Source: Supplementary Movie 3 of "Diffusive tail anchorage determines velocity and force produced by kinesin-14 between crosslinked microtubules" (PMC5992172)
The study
The authors use purified Drosophila kinesin-14 (Ncd), a motor that crosslinks microtubules through its motor and tail domains, and ask how the way the tail is anchored affects the speed and force with which it moves microtubules. There are no cells; everything is filmed in a flow chamber by fluorescence microscopy.

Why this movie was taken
It belongs to an assay used to estimate motor force without optical tweezers. Two sets of microtubules are fixed to the glass by antibodies; one set also carries biotin and is coated with NeutrAvidin. Full-length GFP-tagged Ncd (0.4 nM) is added, then brightly labelled, biotinylated transported microtubules, then ATP. NeutrAvidin can catch the biotin on a transported microtubule. Microtubules carry rhodamine or Cy5; the movie has a red and a cyan channel. The paper does not give the colour key and describes the dyes inconsistently, so which colour is which set is unsure. Single panel, 384 frames, printed clock 0 to 24 min, scale bar 5 µm.

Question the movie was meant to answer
How does a transported microtubule behave over time when Ncd acts on it in the presence of NeutrAvidin-coated microtubules?

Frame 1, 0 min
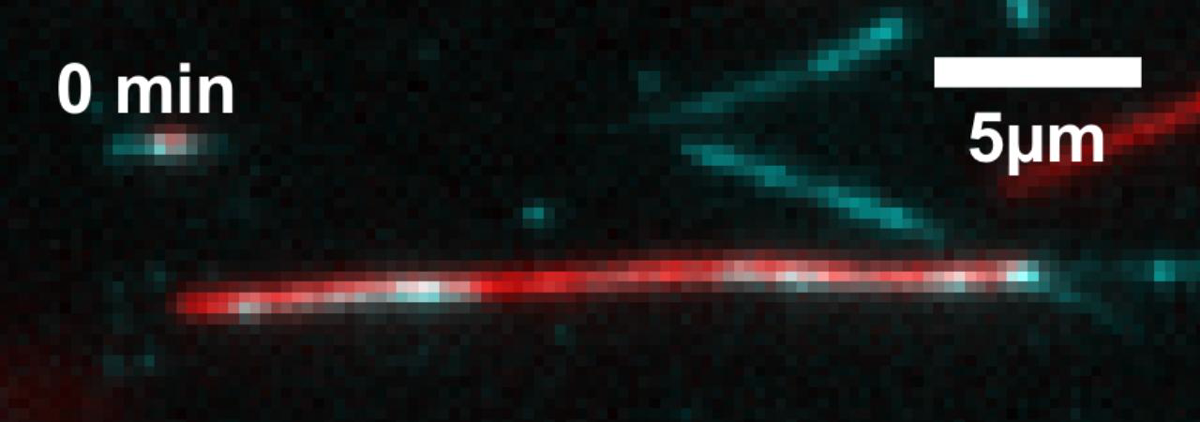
Ncd, a kinesin-14, crosslinks pairs of microtubules. From earlier work, its motor heads use ATP to step toward the minus end of one filament while its tail holds the other without ATP. Tail binding to the lattice is weak and can slip, so part of each motor's effort may be lost as the tail drags along instead of moving the filament. Typically, antiparallel pairs slide, while parallel pairs tend to stay locked because the motors oppose one another.

The assay sets this pull against a second anchor. Glass-bound microtubules act as tracks for Ncd, and some also carry NeutrAvidin, which can capture biotin on a transported microtubule. If captured, that microtubule should stall, bend or tear free, depending on how much force the motor team delivers through its tails.

At the start, a microtubule about 20 µm long carries one dye, with patches of the other dye along it, and it is nearly straight. The overlap fits filaments lying along one another, probably crosslinked by Ncd, although the dye key is uncertain and Ncd itself cannot be identified. Shorter filaments with only the second dye lie nearby, two of them roughly 6 µm long, and are possible fixed tracks or traps. Without obvious buckling, there is no sign of strong compression yet, but one frame cannot show motion, polarity or capture.

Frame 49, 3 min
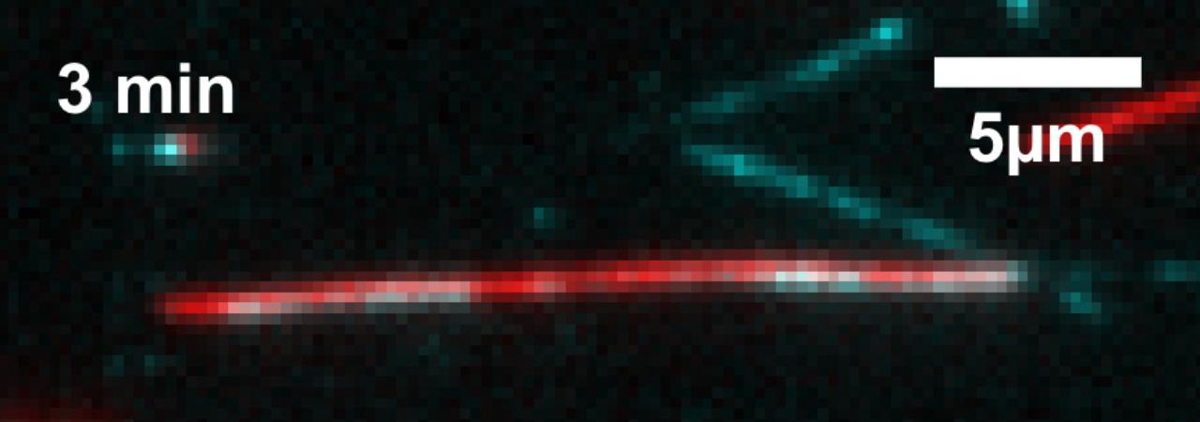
The longer microtubule shifts lengthwise once and then stops, as expected if Ncd briefly pulls it along the filaments it overlaps before something holds it. Its internal brightness pattern moves as one block, by about 0.4 µm, away from the neighbouring pair of filaments. Nearly all of this happens between about 0.6 and 1.5 min, at roughly 8 nm/s. The second-dye patches vary in brightness, but the edges of the bare stretch between them do not move with it. This suggests that the moving filament carries the first dye and slides over stationary tracks, which favours it as the transported microtubule. In the paper's companion sliding movie, too, first-dye filaments travel along fixed second-dye ones. For so small a shift, a slight offset between the two dye channels remains possible.

Its length and gentle curve hardly change, so it is neither buckling nor visibly stretched. Moving filaments in the companion movie typically slide at about 40 nm/s, so something probably resists the motors here: NeutrAvidin bonds, parallel overlaps that oppose motion, or slipping tails. This movie cannot yet separate these.

A second first-dye microtubule nearby sharpens near its end, probably because it has settled closer to the glass, while its visible tip draws back by about 0.6 µm.

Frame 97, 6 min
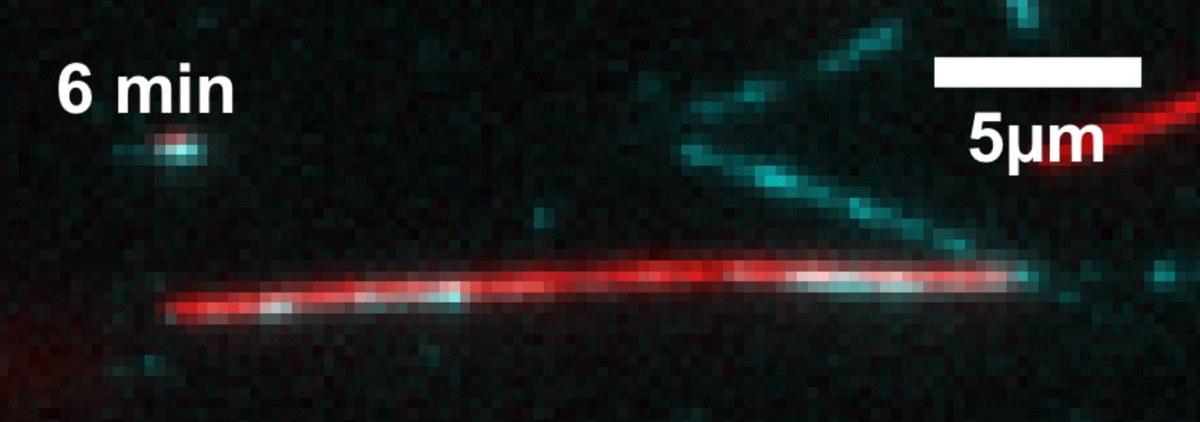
The long microtubule has stopped sliding. Its free ends stay within about 0.1 µm of their 3 min positions, and the early shift away from the neighbouring pair does not continue. The second-dye track segments also hold their place, flickering in brightness, so no relative movement is visible.

The motors and whatever resists them are therefore near balance. NeutrAvidin–biotin capture would explain this, but so would opposing Ncd teams on differently oriented tracks, or tails that slip while heads step. The filament keeps its gentle curve without growing a buckle, so the motors are not yet visibly deforming it.

By contrast, another first-dye microtubule at the edge of the field comes sharply into view near 5 min and then blurs again, probably a loosely held segment swinging above the glass. The second microtubule's tip draws back by another 0.3 µm or so before about 4 min, so it had not settled, as suggested at 3 min.

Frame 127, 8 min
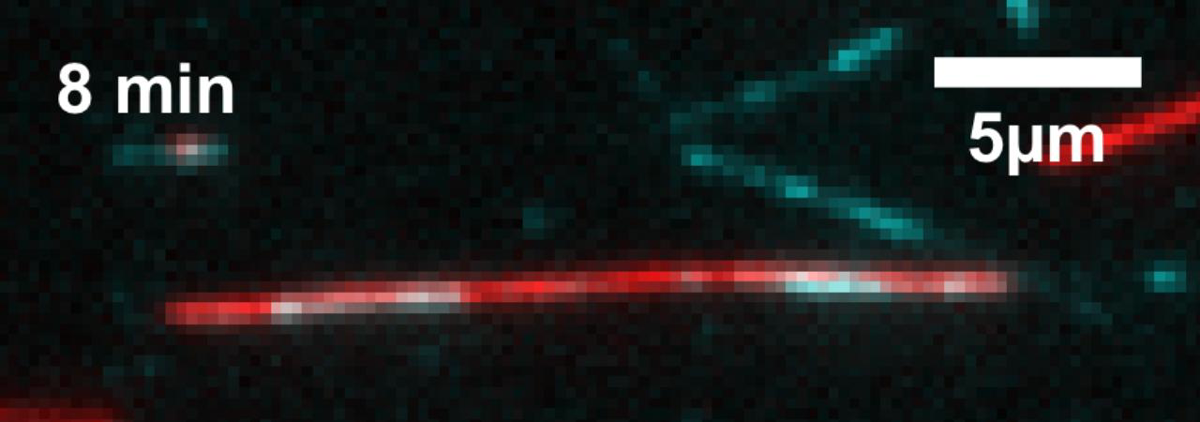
The long microtubule stays stalled: over these two minutes neither end shifts by more than about 0.2 µm, so any net sliding is below about 2 nm/s. It also barely wobbles sideways, whereas the free end of the second first-dye microtubule keeps shifting slightly. The long filament is therefore probably held at several points, by Ncd crosslinks, NeutrAvidin–biotin bonds or both.

Its gentle curve does not deepen, even across the roughly 6.5 µm stretch with little second-dye signal. If that stretch is unsupported and free to pivot at its ends, about 1 to 5 pN of compression should buckle it, for microtubule persistence lengths of 1 to 5 mm (PMC8866476). The motors may be delivering less than that, perhaps because their tails slip, or the load may instead be tension, which would not bend it.

Second-dye patches brighten and dim without a consistent direction, so they show no track movement or new capture. At the field edge, the loosely held first-dye microtubule comes back into view near 8 min, consistent with continued swinging.

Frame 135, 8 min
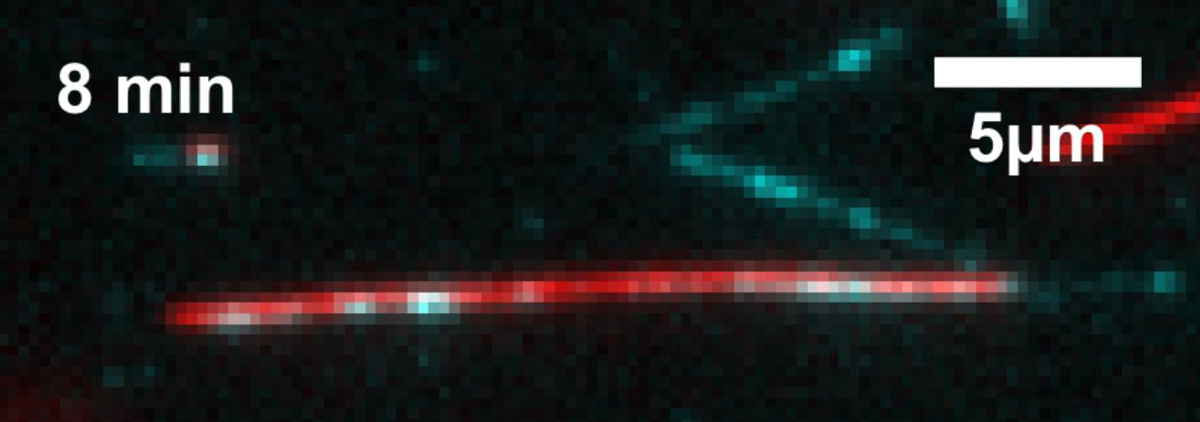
The long microtubule is still stalled. Neither end moves by more than about 0.1 to 0.2 µm over roughly half a minute, and its curve is unchanged, so the motors and whatever holds them remain in balance. Too little time has passed to expose creep of only a few nm/s.

Bright spots along the second-dye filaments come and go within seconds, and the outlines of those filaments stay put. The tracks are therefore not moving. Sparse, blinking dye on dimly labelled microtubules would explain this, as would Ncd-GFP exchanging or diffusing on the lattice if GFP leaks into this channel.

A small first-dye fragment on a short, isolated track shifts about 0.3 to 0.5 µm to one end of that track early on, then stays. The long filament does not shift with it, which argues against drift. Ncd may have pulled it there, but one small jump could also be a loosely tethered fragment rocking. The first-dye filament at the field edge fades again, consistent with swinging.

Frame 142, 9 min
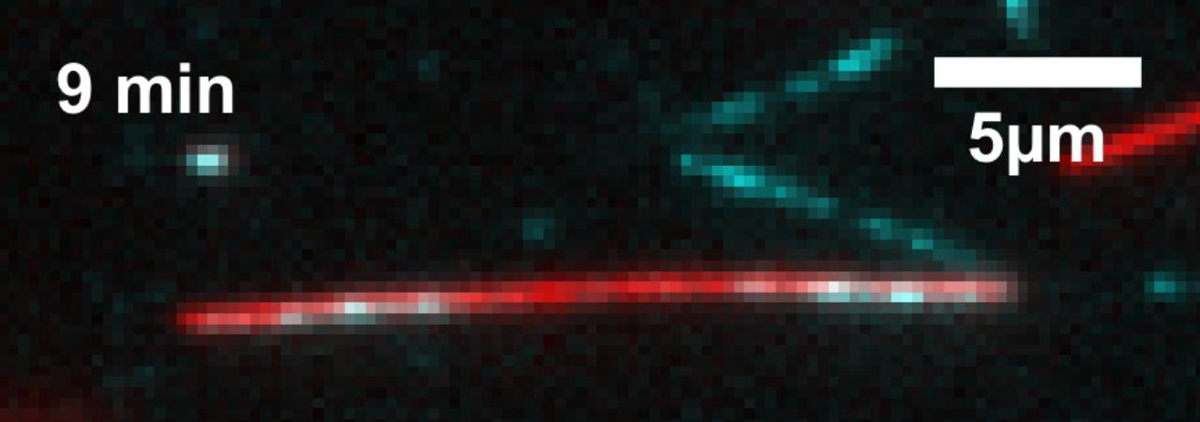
The long microtubule remains stalled, so Ncd's pull and whatever opposes it are still balanced. One end seems to shift by about 0.2 µm late in the interval, but the opposite end hardly moves. Nearby second-dye filaments shift by about 0.1 µm at the same time, so most of this is probably drift rather than a release or a step.

A dim second-dye filament appears intermittently just beyond one end, roughly in line with the long microtubule. If it is a glass-bound track, the stall at that end is not simply a lack of track. NeutrAvidin bonds, opposing Ncd teams or slipping tails all remain possible, and the unchanged curve still gives no sign of growing compression.

The small first-dye fragment stays at the end of its short track, so its earlier jump has not become sustained transport. The second first-dye microtubule's free end still varies in brightness, consistent with loose tethering.

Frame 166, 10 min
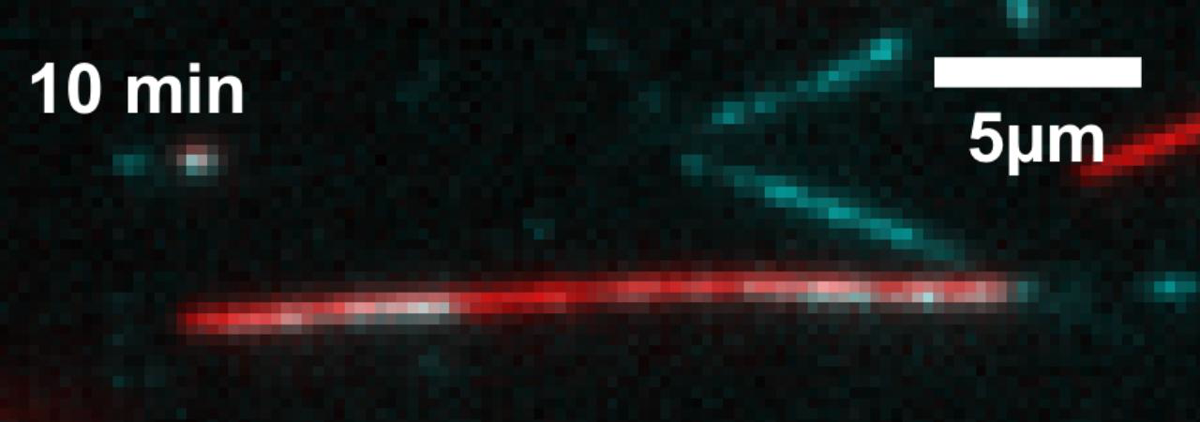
The long microtubule remains stalled. Both its ends stay within about 0.2 µm and its curve is unchanged, so any net force from Ncd is still held in check without visible buckling or release.

The second-dye signal says more. On the neighbouring pair of filaments, bright stretches about 1 µm long change position between successive views, while the filaments themselves stay put. Dye built into a fixed lattice should keep a stable speckle pattern, so the reshuffling leans toward Ncd-GFP binding, leaving or diffusing along fixed microtubules. The paper's companion sliding movie supports this: the same signal rises where a transported microtubule arrives on a track and falls where one leaves, as a crosslinker gathering in overlaps would. The patches on the long microtubule may therefore largely report mobile crosslinkers lying on tracks, and they say little about where NeutrAvidin lies.

The small fragment shifts back and forth by about 0.3 µm, so its earlier jump now looks more like loose tethering than Ncd transport. The field-edge microtubule again appears and fades, consistent with swinging.

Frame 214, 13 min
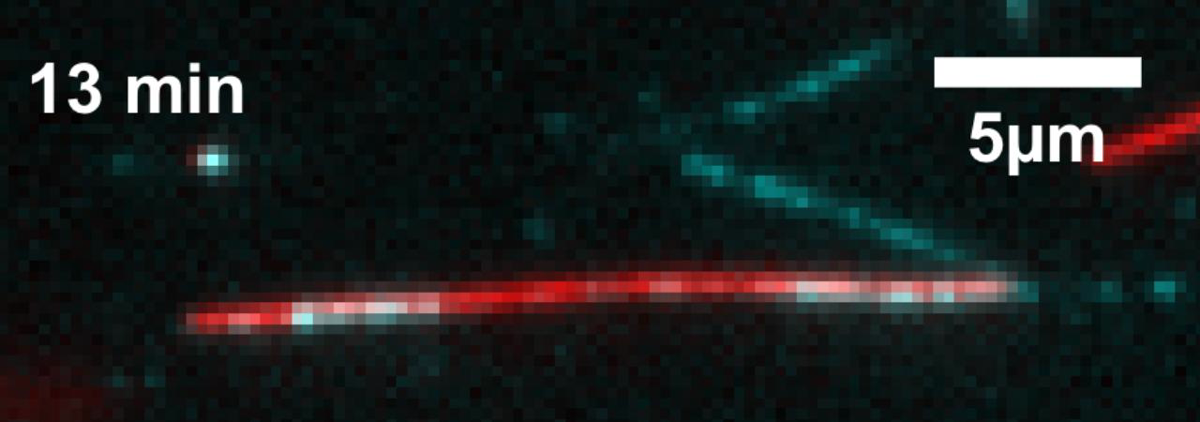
The long microtubule is still held, but not perfectly still. Its tip far from the neighbouring pair, together with its internal brightness pattern, creeps about 0.1 to 0.2 µm toward that pair over these three minutes, bringing the total since 8 min to about 0.4 µm. At under 2 nm/s, this could be slow sliding against a hold that yields slightly, although a small offset between the dye channels is also possible. The other tip does not advance with the pattern, so that end has probably lost some tubulin or dye. The curve is unchanged, so Ncd neither frees nor visibly buckles the filament.

The second-dye signal within its patches keeps redistributing, yet one patch stops at nearly the same place beside the bare stretch. That fits mobile Ncd-GFP confined to a fixed track that ends there, so the patches' limits may mark tracks even if their brightness does not.

The small fragment and its second-dye spot move together by about 0.3 to 0.4 µm along the line of the short track by 12 min and then stay near there, as expected if Ncd gathers where the fragment is held.

The second first-dye microtubule's end draws back by about 0.5 µm. Slow sliding is possible, but so is end loss or a loose tip lifting from the glass.

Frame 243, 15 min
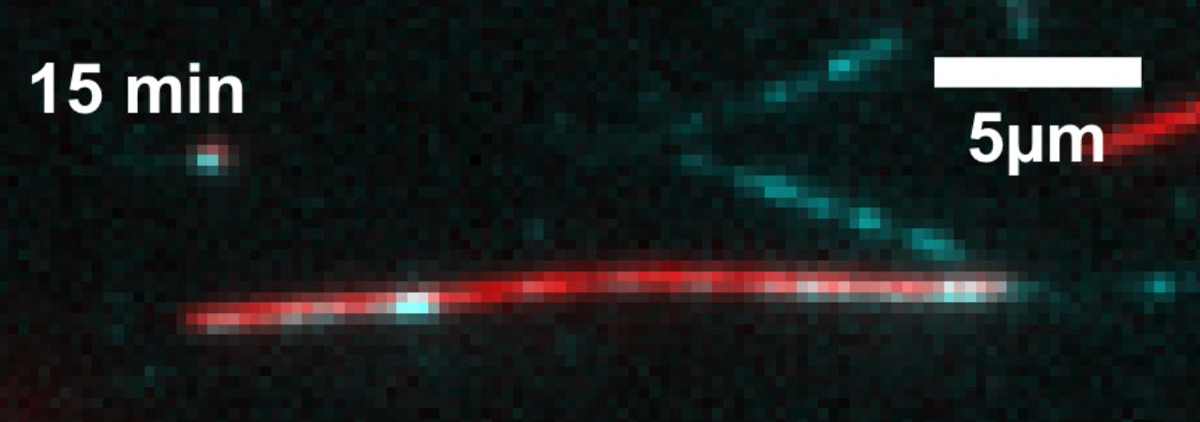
The long microtubule stays pinned near both ends, but its middle is becoming freer and may be starting to bow. Both ends hold within about 0.2 µm, while the bare middle stretch bows slightly deeper, from about 0.2 to 0.3 µm at its peaks, and fluctuates sideways two to three times more than in the first eight minutes. The bare stretch has also lengthened, from about 6 µm at the start to nearly 8 µm, as the inner edges of both second-dye patches receded. A longer unsupported stretch should wobble more and buckle at roughly half the load, so lost crosslinks or shortening tracks could be preparing the filament to give way. Thermal bending alone could still explain a bow this small: pinned across 8 µm, it should reach roughly 0.05 to 0.1 µm. If the bow persists, Ncd at one end is probably pushing against a hold at the other. It needs only about 10 nm of lengthwise shortening, so unmoving ends cannot rule out compression.

Second-dye signal gathers into a bright spot where its patch meets the bare stretch. Motors collecting at a track end would explain this, but similar spots have come and gone, including on the neighbouring filaments.

The small fragment's first-dye signal switches sides of its second-dye spot, again favouring rocking over transport.

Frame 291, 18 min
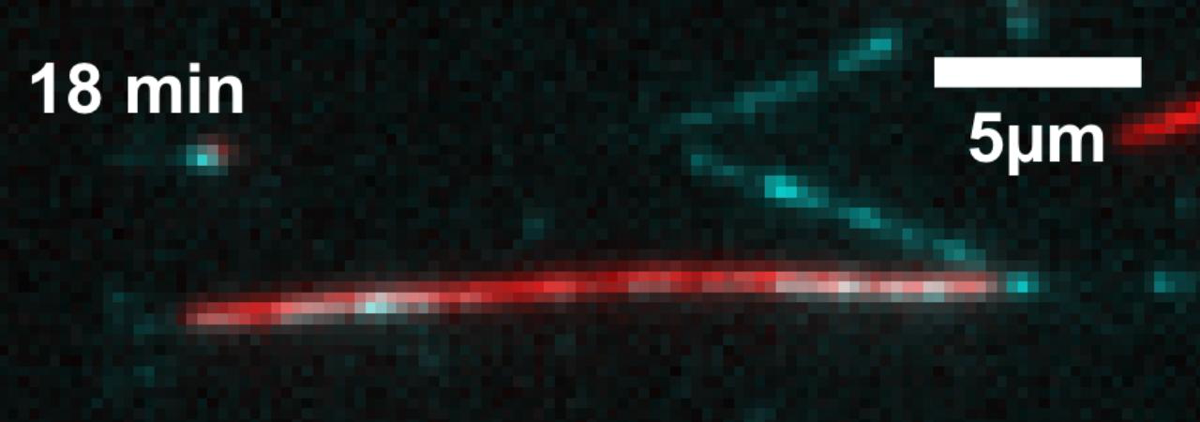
The long microtubule remains held, and its suspected buckle comes and goes. The middle stays slightly bowed, fluctuating up to about 0.4 µm near 16 min, then flattens to its resting curve by about 17 min. Such a short-lived bow fits a fluctuation of the long unsupported stretch, though a brief push by Ncd that slips back would look the same.

The tip beside the neighbouring pair draws back by about 0.2 µm, while the opposite end stays put and the filament's internal brightness pattern does not follow. Had Ncd pushed this tip inward against a hold, the bare stretch should have bowed by most of a micrometre. It did not, so loss of tubulin or dye from the tip fits better than sliding. The second first-dye microtubule's end retreats by about 0.8 µm, much of it near 16 min and in the opposite direction, so drift is not the cause and end loss may be general here.

Two dim second-dye lines lie beyond the long microtubule's tip: one in line with it, probably a track that continues, and one angled, the continuation of the lower neighbouring filament, which crosses just past the tip. A lasting bright spot forms at that crossing, possibly Ncd-GFP gathering where two tracks meet.

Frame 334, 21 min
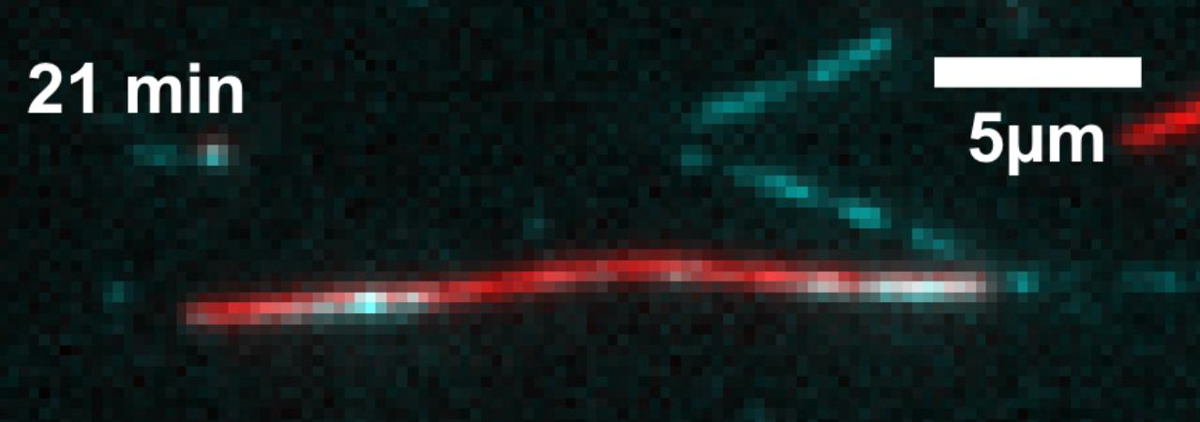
The long microtubule may now begin to buckle, most simply because Ncd pushes one part of it against a hold elsewhere. A slight bow of the middle near 19 min relaxes, and smaller ones come and go. Then, in only the last ten seconds or so, the stretch with little second-dye signal arches to about 0.45 µm, roughly 0.25 µm above its usual curve, while both ends stay within about 0.2 µm. For microtubules of known stiffness pinned across roughly 8 µm, thermal bending should be 0.05 to 0.1 µm, and the middle has lately fluctuated by about 0.05 µm, so compression of about a piconewton or a few fits better. Less than 0.1 µm of inward movement is needed. This larger bow must still persist to be convincing. NeutrAvidin capture or a locked, opposing motor team could supply the hold; the earlier relaxations could reflect slipping tails.

The small fragment moves about 0.8 to 1 µm along its short track near 20 min, carrying its second-dye signal, then returns. That suggests weakly attached, back-and-forth sliding rather than directed transport, and is more than the tethered rocking proposed earlier.

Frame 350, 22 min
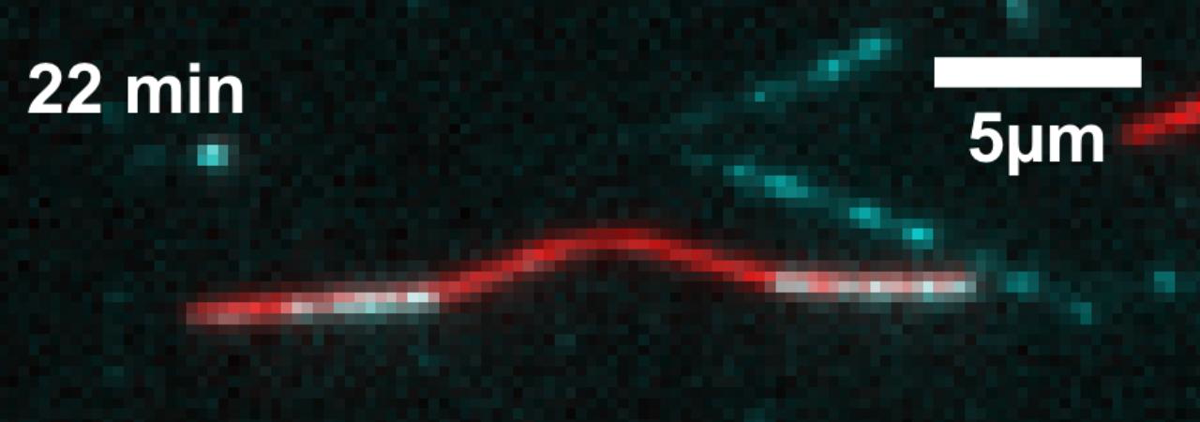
The long microtubule now buckles clearly, probably because Ncd on the overlap beside the neighbouring pair pushes it toward a segment held further along. The earlier bow first relaxes almost to the resting curve, rebuilds unsteadily to about 0.5 µm, then jumps to about 1.1 µm in roughly the last ten seconds. The near tip moves inward by about 0.3 µm while the far tip stays put. An arch this tall across about 8 µm needs nearly that much extra slack, so the motors really are feeding the filament inward.

The arch is confined to the bare stretch, and both flanks still lie along their second-dye patches, which strengthens the case that the patches mark fixed tracks. The arch's curvature, with microtubule persistence lengths of 1 to 5 mm (PMC8866476), implies roughly 2 to 9 pN. Later work puts the force of several Ncd motors sliding overlapped microtubules below 1 pN (PMC7244531), so the lower end seems likelier, and a team probably acts.

The far end stays fixed. NeutrAvidin capture would explain that, but so would Ncd locking a parallel overlap. In other work, a filament locked in parallel at one end and driven by Ncd at the other looped in its middle (PMC7244531). The earlier relaxation could reflect slipping tails or a briefly yielding hold.

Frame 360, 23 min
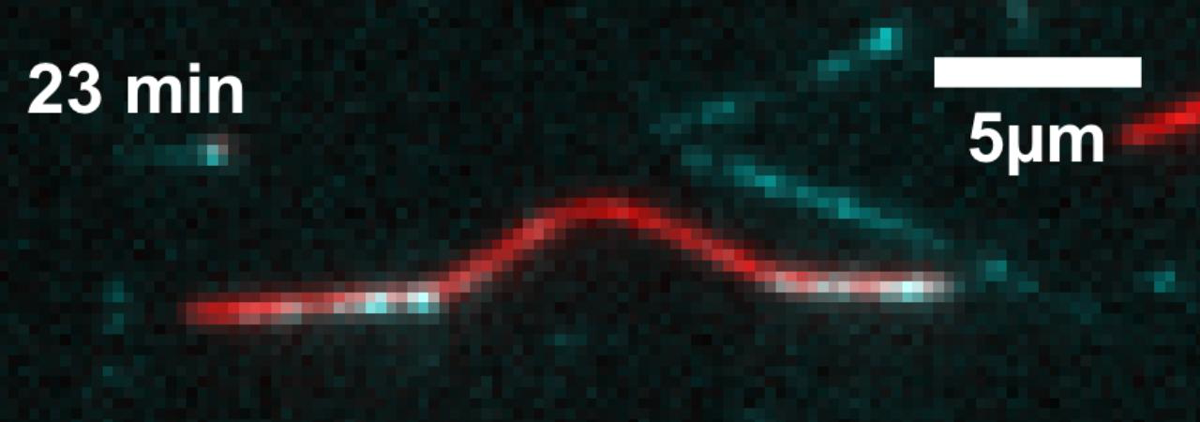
Ncd keeps driving the long microtubule into its far-end hold. The near tip slides inward by another 0.6 µm in a little over half a minute, more in the second half, while the far tip does not move. The arch grows from about 1.1 to 1.9 µm, taking up roughly the slack the tip supplies, so this is transport rather than tip loss.

At about 16 nm/s, the push is still slower than the typical 40 nm/s of moving filaments in the paper's companion movie. Once a filament has buckled, further bending adds little resistance, so the motors can advance without stalling. The arch's shape agrees: the load it implies is, if anything, slightly lower than at 22 min, though its absolute size depends on the filament's stiffness. Several motors probably share it. Nothing slips back visibly, so tail slippage does not cancel their progress.

The second-dye patch beside the neighbouring pair keeps its inner edge but shortens with the tip, exposing no equally bright track. The 22 min reading as a fixed track is therefore incomplete: its brightness mostly marks the overlap itself, probably through Ncd-GFP gathered there. The far hold could still be NeutrAvidin or locked motors.

